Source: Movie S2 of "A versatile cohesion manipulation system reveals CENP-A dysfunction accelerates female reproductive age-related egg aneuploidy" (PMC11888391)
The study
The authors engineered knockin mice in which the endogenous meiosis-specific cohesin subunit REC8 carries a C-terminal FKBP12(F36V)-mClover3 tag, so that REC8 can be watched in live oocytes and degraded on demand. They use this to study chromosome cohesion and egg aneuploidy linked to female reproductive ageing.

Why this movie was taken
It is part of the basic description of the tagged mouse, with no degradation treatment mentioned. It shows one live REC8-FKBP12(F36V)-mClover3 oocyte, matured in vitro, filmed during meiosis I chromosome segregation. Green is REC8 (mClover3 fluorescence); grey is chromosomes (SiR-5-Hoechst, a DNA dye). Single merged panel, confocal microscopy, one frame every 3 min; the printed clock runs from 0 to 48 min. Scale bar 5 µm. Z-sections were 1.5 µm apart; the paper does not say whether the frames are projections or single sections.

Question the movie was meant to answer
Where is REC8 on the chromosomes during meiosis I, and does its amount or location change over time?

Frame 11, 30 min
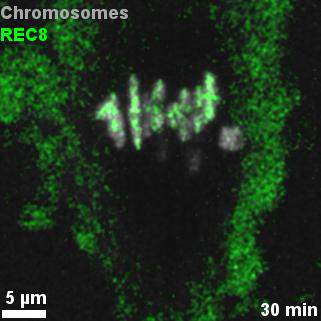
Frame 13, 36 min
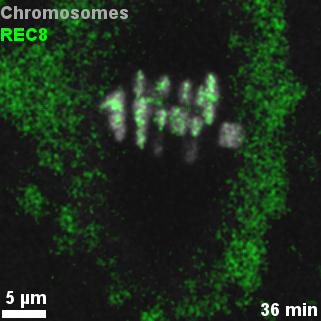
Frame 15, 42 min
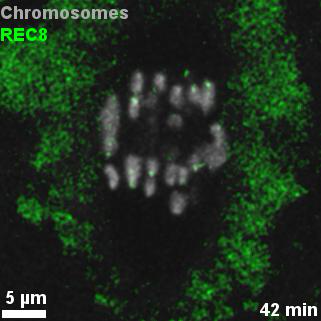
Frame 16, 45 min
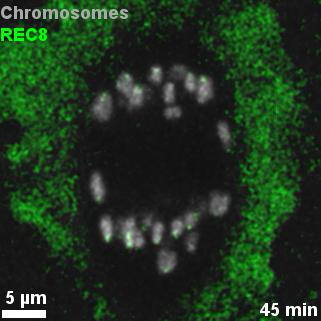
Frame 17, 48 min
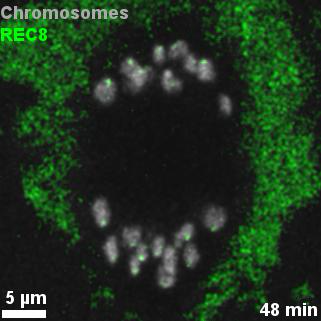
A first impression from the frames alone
An edge bivalent stays full length and apparently joined after nearly all visible REC8 has left it. Seen: at 42 min this edge chromatin is still one continuous stretch of about 7 µm, close to its metaphase length. Most other chromosomes have already parted by about 10 µm. It kept more REC8 than its neighbours at 39 min, but by 42 min almost none is visible except near one tip. By 45 min its likely products are about 8-9 µm apart. Known: arm cohesin locks homologs, but DNA catenation can also join them. Inference: slow REC8 loss alone does not explain a link that outlasts the visible REC8. The link may be residual catenation, cohesin below detection, or weaker pull at the plate edge. Two overlapping chromosomes could mimic one joined bivalent.

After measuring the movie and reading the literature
Edge chromosomes trail central ones by minutes
In the one mouse oocyte filmed, chromatin at both visible edges of the plate still looks continuous in one frame after central partners have parted and most visible REC8 is gone, but the left-hand body cannot be shown to be a single chromosome pair and nothing in the movie shows a link other than REC8.

What could not be tested comes first. The displayed movie has no z-stack, no chromosome identities, a 3-min interval and one oocyte. No other movie opened follows REC8 through anaphase. A physical link between homologs therefore cannot be tested here.

Homologous chromosomes are held together by cohesin on their arms until REC8 is cut. The first reader saw one edge pair still whole at 42 min after its REC8 had gone, and suggested a further link.

The appearance is real. The left-edge chromatin is one 6.8 µm piece over thresholds 60-95, while central sets are 7.8-11 µm apart. Its green excess falls from 31 to 6.5 between 39 and 42 min without matching cytoplasmic loss. Parted chromosomes in that frame read 0 to 7.9, and one streak 13, so its REC8 loss is ordinary. It was 5.6 µm at 39 min, so it lengthened slightly.

The right edge behaves alike, though its continuity is weaker and breaks at threshold 85. Presumed products are 9.3 and 8.3 µm apart at 45 min, against 17.0 for the central mass; both edges run roughly 3-4 min behind. So 2 of 2 edges in one oocyte trail, despite very different visible REC8 at 39 min (31 and 2.4), the low value perhaps being a focus effect. Across movies the support is mixed: a rod trails at the spindle edge in wild-type S3 but not clearly in S4.

Is the left body one bivalent? REC8-poor chromatin lies beneath the arrowhead from 0 min, first separate and then abutting, and an apparently unpaired rod lies below the body at 42 min. These favour a composite. Against it, the area is nearly conserved into two products, and the lowest quarter carries REC8 at 39 min. Uneven motion of the two halves, which I first took as support, also occurs on the right, so it does not help. I put a composite at about 50% and end-to-end homologs at 35%.

Either way no special link is needed: homologs released by REC8 cleavage and pulled late would look the same, and no thread is seen at 45 min. Weaker pull at the outer equator is known before anaphase; that it causes this lag is inference.

Fig. 1B shows the same frame without remark, and Figs 1C-D and S2 do not give separation timing against REC8. What remains new is small: late parting at both edges of one oocyte, with REC8 in view.

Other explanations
1. Residual REC8 below detection or in other sections as main cause (about 8%). For: residue at 42 min is near display and compression noise; 40 µm stack but one displayed view. Against: parted chromosomes show the same residue.
2. DNA catenation or another non-cohesin link (about 5%). For: the body is still continuous when visible REC8 is low; topological links are known elsewhere. Against: no thread at 45 min, no perturbation, one-bivalent identity unproven, and unlinked homologs that start late would look the same.
3. Display, compression or bleaching artefact (about 2%). For: compressed merged colour, noisy green. Against: continuity over thresholds 60-95 on the left, clear gaps beside it, no matching cytoplasmic loss. On the right continuity ends at 85, so there it is weaker.

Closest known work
Nearest: PMC12457643 (opened at matched passages). Mouse oocyte meiosis I; cites Takenouchi 2024 for earlier stretching and stronger pull in the inner equator, and shows outer pairs fail to stretch when KIF11 is halved. Same: inner/outer difference. Differs: before anaphase, no REC8. What is left as new: both edges parting about 3-4 min late in one oocyte with REC8 visible.
PMC6680117 (opened at matched passages): anaphase II laggards usually segregate correctly; 9 of 13 came from among normally segregating chromosomes. Differs: meiosis II, not an edge rule.
PMC4207608 (opened at matched passages): Top2 separates heterochromatin in fly oocytes; a role in chiasma resolution at anaphase I could not be assessed. Differs: fly, knockdown.
PMC12618256 (opened at matched passages): published source.
PMC3338505, PMC4686863: search entries only; mitotic bridges.

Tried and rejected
My own first argument, that slow motion of the lower half shows the left body is a composite, was rechecked with intensity-weighted halves, three cut positions and drift from the whole central mass. The right edge shows the same asymmetry, so the argument is withdrawn.
One- versus two-rod fit at 42 min: two rods fit better (residual 1212 against 2576) but one blur and two lengths were implausible and poorly constrained; not used.
REC8 at 39 min against parting at 42: no visible relation in this plane, but focus-dependent and few bodies.
S3 and S4 at anaphase onset: 6-min steps skip it.
Literature searches gave no direct match; they cover openly licensed titles and abstracts only.

